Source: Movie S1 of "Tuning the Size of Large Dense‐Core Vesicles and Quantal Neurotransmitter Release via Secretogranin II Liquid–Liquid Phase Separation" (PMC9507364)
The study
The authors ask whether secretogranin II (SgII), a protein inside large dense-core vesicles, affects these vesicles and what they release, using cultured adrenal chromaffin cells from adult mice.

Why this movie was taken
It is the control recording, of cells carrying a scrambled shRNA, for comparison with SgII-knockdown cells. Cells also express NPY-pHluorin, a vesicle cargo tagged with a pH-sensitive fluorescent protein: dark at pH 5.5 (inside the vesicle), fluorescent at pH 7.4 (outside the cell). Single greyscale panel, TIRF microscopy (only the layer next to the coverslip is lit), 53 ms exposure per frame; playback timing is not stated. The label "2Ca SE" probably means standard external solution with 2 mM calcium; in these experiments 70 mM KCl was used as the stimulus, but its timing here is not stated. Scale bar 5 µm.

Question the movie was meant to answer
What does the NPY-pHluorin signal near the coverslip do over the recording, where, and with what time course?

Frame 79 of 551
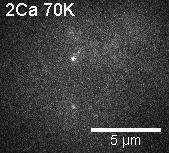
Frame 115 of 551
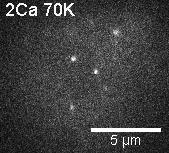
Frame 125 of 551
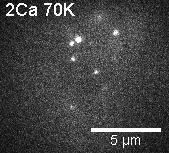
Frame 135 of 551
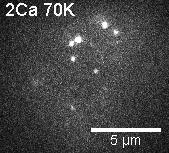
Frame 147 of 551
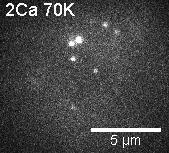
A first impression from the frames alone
One fused vesicle stays neutral, compact and immobile for the remaining 25 s, through return to standard solution. Seen: it appears at a dark site and keeps nearly the same brightness and position to frame 551, while vesicles within a few micrometres go dark. Return to standard solution at frame 416 produces no visible loss. Established: a resealed vesicle with working proton pumps should reacidify over seconds, and an open pore that dilates should let NPY escape. Inference: this may be an arrested fusion state, with a pore that passes protons but not NPY, a resealed vesicle with failed acidification, or an undissolved core stuck at the surface. It is not moved inward or recaptured during the recording.

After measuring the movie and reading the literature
One released vesicle stays lit, hardly moving
In one stimulated mouse adrenal cell, one vesicle lit up as if it had opened to the outside and then stayed bright and fixed for the remaining 25 seconds, losing only about a tenth to a fifth of its light, which matches a "long persistent" kind of release event already described in neurons.

What decides the mechanism is missing: the movie has no acid, quencher, NH4Cl or membrane-dye step, so open pore, resealed vesicle and undissolved core cannot be told apart. The claim kept is narrow: 1 of 23 bright events in one cell, and 0 of 21 in the one comparable movie, stayed near full brightness for about 25 s (playback interval assumed equal to the 53 ms exposure).

NPY-pHluorin is dark in an acidic vesicle and bright once a fusion pore lets protons out. Usually the light then goes, because the peptide leaves or the vesicle reseals and acidifies. Here the site is at background until frame 75 and brightens in place over frames 76-79, just after the 70K label at frame 74. Its width stays diffraction-limited and its centre within about 50 nm, partly moving with a neighbour. Some pixels clip, so I used a clip-aware fit (12% loss) and a nearly unclipped ring (about 20% loss). "Nearly the same brightness" is fair but hides a slow decline. At the wash label there is no loss; the signal rises by about 4-6%, of doubtful significance.

Against my first guess, bleaching is not shown to cause the decline: a faint spot lit earlier does not fade, and a flat neighbour fades more slowly, though the errors are large.

The neighbours calibrate the method. The median bright event lasts 1.5 s. One other spot lasts from frame 87 to the end but loses over half its light, and another stays flat for 10.9 s and then goes dark in under a second. Long events are thus a minority, not a single freak.

A diffuse cloud at frame 79 might suggest partial release, but its peak lies about 0.55 um from the spot and the spot does not dim. It is not used as support.

The best reading is a real fusion whose peptide stayed put. Debris is unlikely, because the spot appears in place at stimulation. Resealing without acidification remains possible.

The source paper does not discuss such events: its definition requires a following decrease or diffusion, its example traces are short, and it names only full fusion and kiss-and-run; Figs 2 and 6 do not show this experiment. The class is known. PMC5814729, with the same probe in neurons, defines "long persistent" events over 10 s and gives the same explanations. PMC5013665 reports "stay fusion" over 30 s in chromaffin cells. What remains is one example in a different cell type.

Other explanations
1. Debris or aggregate arriving at the glass (about 5%). For: compact, immobile, constant. Against: brightens in place without approach or width change, 3-5 frames after the 70K label, followed by a burst of other events. 2. Clipping hiding a large loss (<3%). For: core pixels clip and the ring loses more (20%) than the fit (12%). Against: both are far from darkening, and the same disc measure sees neighbours go dark. 3. Vesicle resealed with failed acidification (about 15%). For: the light simply stays. Against: PMC5814729 calls it rare; no quench test here. 4. Repeated fusions at one spot (<5%). For: a small rise near frame 416. Against: no dark gap in 25 s. 5. Partial release then arrest, from the frame-79 puff: not established; the puff peaks off the spot, the spot does not dim, and it may be a separate fusion.

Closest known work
Nearest: PMC5814729 (opened). NPY-pHluorin in mouse hippocampal neurons; class "long persistent" (>10 s), explained as stable cargo deposits at the surface or, rarely, vesicles that reseal but fail to re-acidify rapidly, citing de Wit 2009 (not opened). Same probe and phenotype; different cell and stimulus. Left as new: only one example in a chromaffin cell. PMC5013665 (opened): chromaffin "stay fusion", omega profiles filled with dye for >30 s, 29% of events; same cell type and time scale, but membrane shape, not retained NPY. PMC6557626 (opened): beta cells, NPY flashes lasting up to several seconds before release; limited to granules that eventually release. PMC10761761 (opened): review, seven fusion modes, narrow pores may give partial release. PMC4474633 (opened): NPY-FP flashes before release. PMC7890040 (opened): protocol measuring event duration.

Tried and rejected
Duplicates and label timing; clipping, width, drift; debris arrival; bleaching reference, which did not support bleaching as the cause of the loss; wash step, which showed a small rise rather than a fall; puff as proof of partial release, rejected because its peak is off-centre. The halo survey at other onsets was contaminated by neighbours. Tail probabilities in a check left out the >20 s events and are not used. A 16 s dim track in S2 is not counted: its site was lit at about the same level from the start (37 before, 33-35 after). Any SgII effect: one cell per condition and a possible file swap. The last literature search was refused, none left.

